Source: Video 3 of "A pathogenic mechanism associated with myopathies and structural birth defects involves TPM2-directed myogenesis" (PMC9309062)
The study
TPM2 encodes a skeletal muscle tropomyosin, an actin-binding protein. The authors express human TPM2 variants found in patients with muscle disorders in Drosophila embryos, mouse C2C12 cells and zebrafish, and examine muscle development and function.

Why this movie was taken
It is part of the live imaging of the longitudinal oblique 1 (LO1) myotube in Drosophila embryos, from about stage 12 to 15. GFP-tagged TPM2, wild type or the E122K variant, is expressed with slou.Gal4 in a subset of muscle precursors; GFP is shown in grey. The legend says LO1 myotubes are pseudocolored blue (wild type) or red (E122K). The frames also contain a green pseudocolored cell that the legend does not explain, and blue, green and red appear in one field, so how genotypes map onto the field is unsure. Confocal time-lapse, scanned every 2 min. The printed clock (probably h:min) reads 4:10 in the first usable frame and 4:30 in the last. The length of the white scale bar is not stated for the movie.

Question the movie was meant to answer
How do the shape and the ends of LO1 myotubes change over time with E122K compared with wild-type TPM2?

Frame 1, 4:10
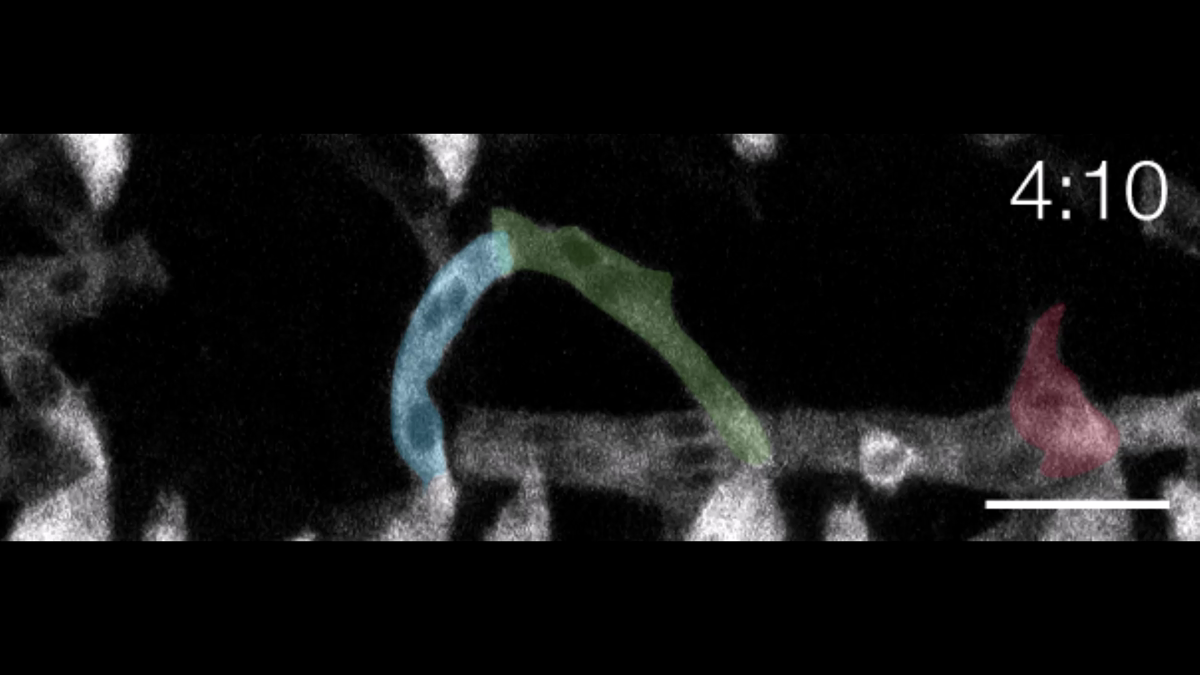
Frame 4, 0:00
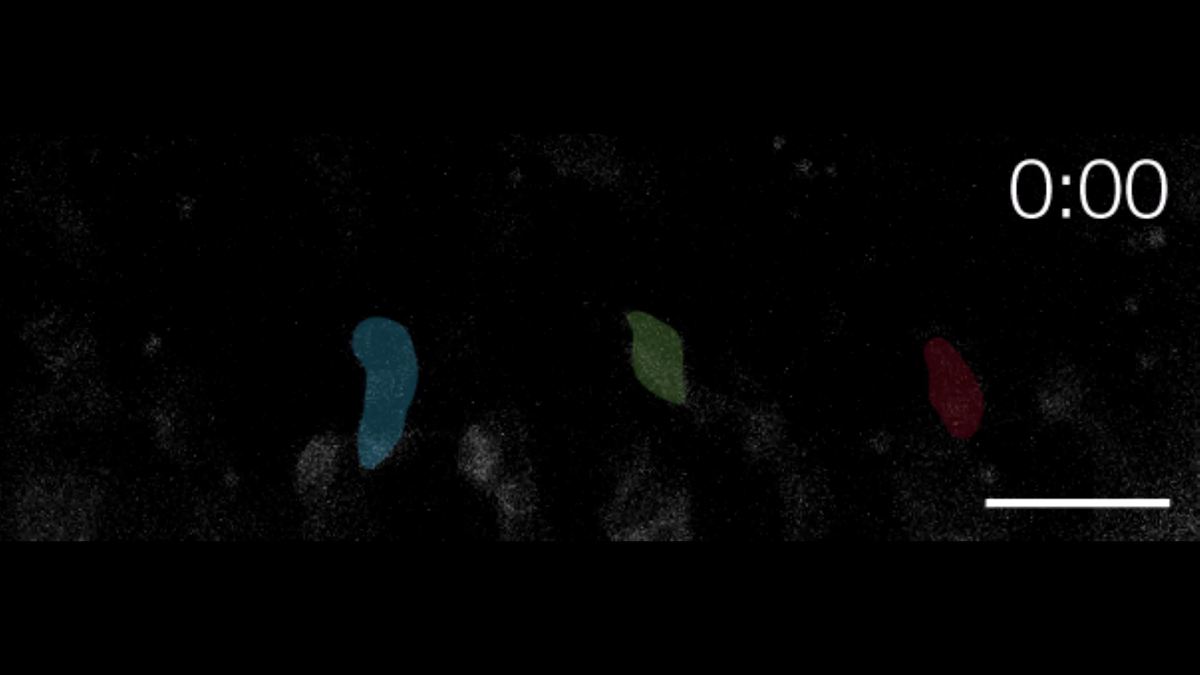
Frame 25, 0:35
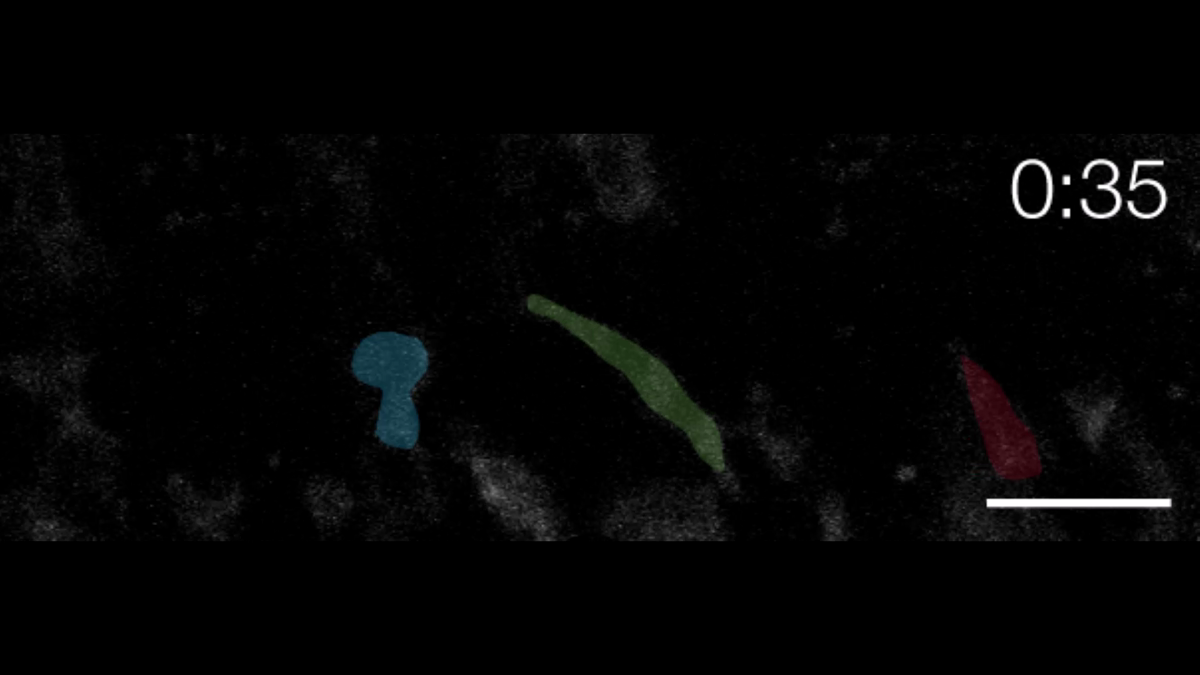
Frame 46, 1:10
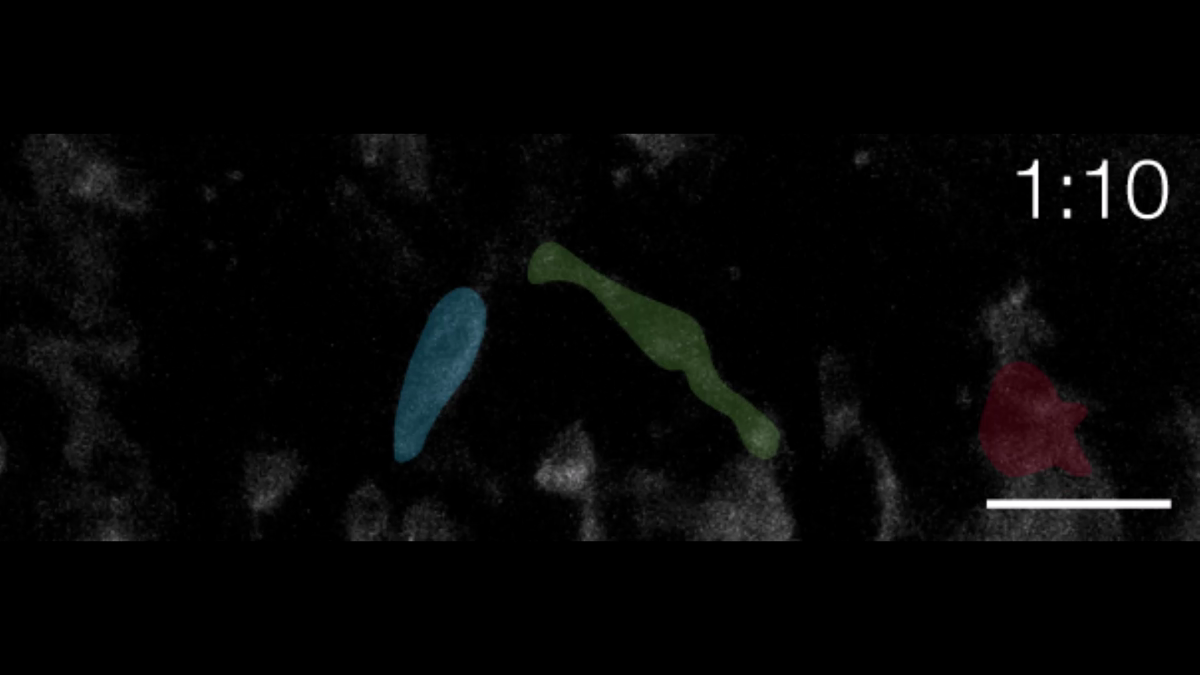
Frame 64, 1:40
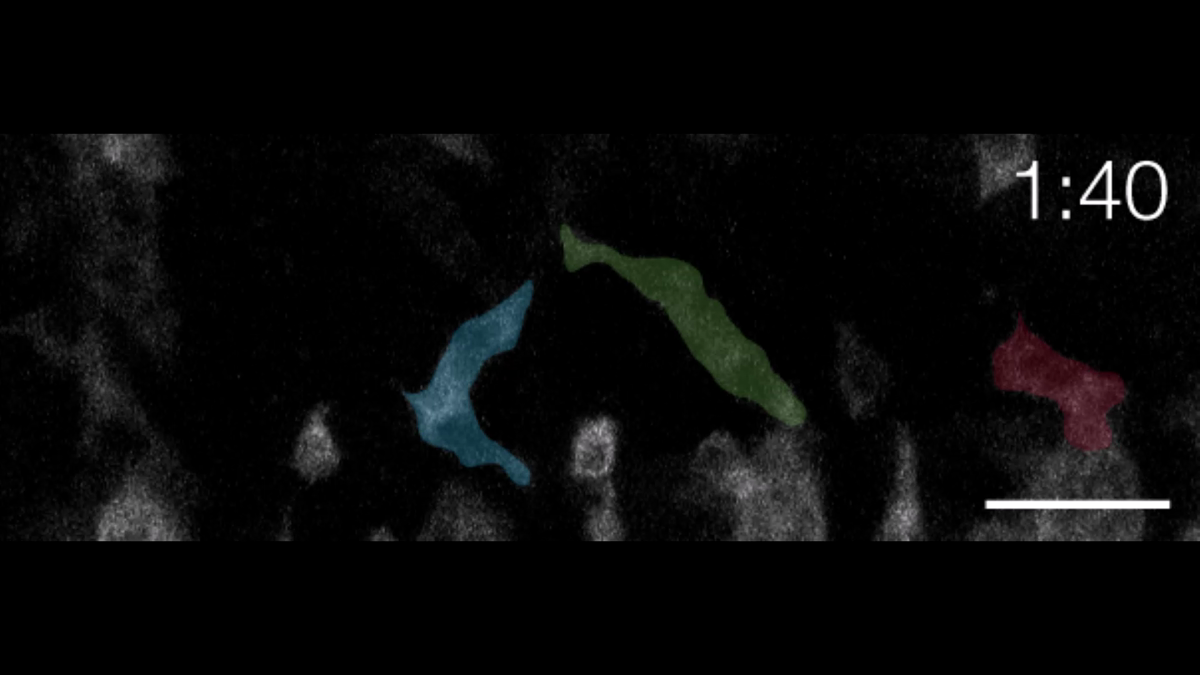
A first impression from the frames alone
The dorsal end points forward first, loses those lobes, then commits backward from the opposite corner. Seen: forward-pointing dorsal lobes form at about 0:20 to 0:40 and are withdrawn. At 0:45 a spike appears on the opposite corner, and from then on this end leans toward the middle cell. The cell lengthens only after the switch. Known from other work: normal LO1 tips meet a choice point and turn to the front of the segment (PMC11417883). Inference: protrusion starts on the correct side, but it is not stabilized there, so the defect would lie in consolidating a choice and not in making protrusions. Caution: GFP-TPM2 is dim here, outlines are hand drawn, and a wild-type control can carry a temporary backward branch.

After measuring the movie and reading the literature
A mutant muscle cell leans the wrong way
In one fly embryo, one muscle cell carrying a disease version of tropomyosin briefly bulged toward its normal target, pulled the bulges back, and then leaned and grew toward the opposite side, a change the source paper already plots as a fluctuating cell angle.

LO1 muscle precursors grow two ends, and the dorsal end normally turns to the front of the segment. The first reader saw the blue LO1 push lobes forward, lose them, and commit backward. This rests on 1 of 3 cells in one embryo; no second E122K embryo, actin, adhesion or tendon marker is available, so cause is untested.

The sequence is largely there. The movie gives one image per 5 min. Forward reach is 53 px at 0:20 and 45 px at 0:30, with almost none at 0:25. Under the hand-drawn tint the lobes read about 48, against 43 for an empty strip of mask and 47.5-49 for the visible tip of the green cell. They hold GFP, dimly, with loose outlines. At 0:45 the lean turns backward and stays so to the last time measured, 2:40. It had already been slightly backward at 0:25, and lengthening is visible at 0:40, before the spike, so the clean order in the first description is overstated.

The interpretation is weaker. In 2 of 2 wild-type cells forward projections also shrink and regrow before the forward turn, so losing an early lobe is not abnormal by itself. The side is: wild-type lean was forward at 52 of 52 times. Against me, wild type kept some forward reach throughout and blue did not. One of 2 K49Del cells partly resembles it, but much later and keeping its forward corner. Green, in the same field, looks normal. Choosing a side and stabilising a choice cannot be told apart here.

I also tested whether GFP at the wrong corner foretells the turn. It does not: correlations with later lean change are near zero, and wild-type cells that turned forward were brighter on the backward side at 12 of 18 and 17 of 18 earlier times.

The source paper has the core. Its text says E122K dorsal edges go medially or posteriorly. Fig. 3D plots this cell: my roundness follows the solid E122K curve closely, and the angle curve peaks at 20 and 30 min, the two lobes, then drops; later angles match less well. Red matches the dashed curve, so both cells are E122K despite the legend's colours, and panel numbering appears to differ. The supplement holds no further figure.

What is left is only the order of events in one cell. Many E122K and wild-type LO1s imaged with membrane, F-actin and tendon labels would be needed.

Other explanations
1. Failure to consolidate a correct choice (first reader's reading), about 15%. For: forward lobes come first and are lost twice; one K49Del cell points forward (lean -0.19 at 24-32 min), shortens, and leans backward from 136 min (+0.06, +0.14 at 176). Against: 2 of 2 wild-type cells also reduce forward projections; the K49Del cell keeps its forward corner; adhesion and actin untested.
2. Occasional misrouting not specific to E122K, about 10%. For: some wild-type TPM2 LO1s have attachment defects in Fig. 2C; green is normal. Against: abnormal LO1s are significantly more frequent with E122K in Fig. 2C, and red is abnormal too.
3. Lobes mainly a tracing or focus artefact, about 10%. For: about 6 levels above the mask floor; area and height jump between images; the 0:25 mask has an empty strip. Against: lobe signal equals the green tip and exceeds the empty strip. The later backward lean is bright and secure.
4. Embryo drift: rejected, lean is measured within the cell.

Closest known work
Nearest: PMC9309062 (source; opened by keyword passages, Figs 2 and 3 viewed): same cell, same posterior misdirection, angle plotted. Left as new: only the order of events in one cell.
PMC11417883 (opened, passages): wild-type LO1 reaches a choice point at 60 min and goes anterior; no TPM2 reversal in the passages read.
PMC8828718 (opened, passages): bsd mutant LO1s attach to incorrect tendons and fail to keep linear microtubule arrays; different gene, no forward-then-backward sequence in the passages read.
PMC6127725 (abstract only): exploratory tip filopodia, suppressed by integrin on attachment, in lateral transverse muscles.
PMC7431191 (abstract only): muscle identity sets attachment-site choice.

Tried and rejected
GFP bias as a predictor, rejected: at 0:30-0:40 the backward corner is brighter than the forward lobe in the blue cell (52.8 vs 48.2, 58.7 vs 49.0, 61.7 vs 49.5), but bias does not correlate with later change in lean (blue r = 0.07, -0.01, 0.00 at lags of 5, 10, 15 min), the blue bias is -1.5 at 0:20 and -0.2 at 0:25, and wild-type cells that turned forward were brighter on the backward side at 12 of 18 and 17 of 18 times before 108 min.
Empty-mask idea, rejected: an offset set too high made the lobes look empty; floor and empty-strip control show GFP.
Phase correlation failed on a library argument, replaced by brute-force alignment. Tint opacity could not be calibrated, so signals are luma over a floor.
Blue cell as wild type (legend colours): rejected, its curve is plotted as E122K. Searches for LO1 FGF-guidance primary papers found only the review and the Polo/Bsd paper.

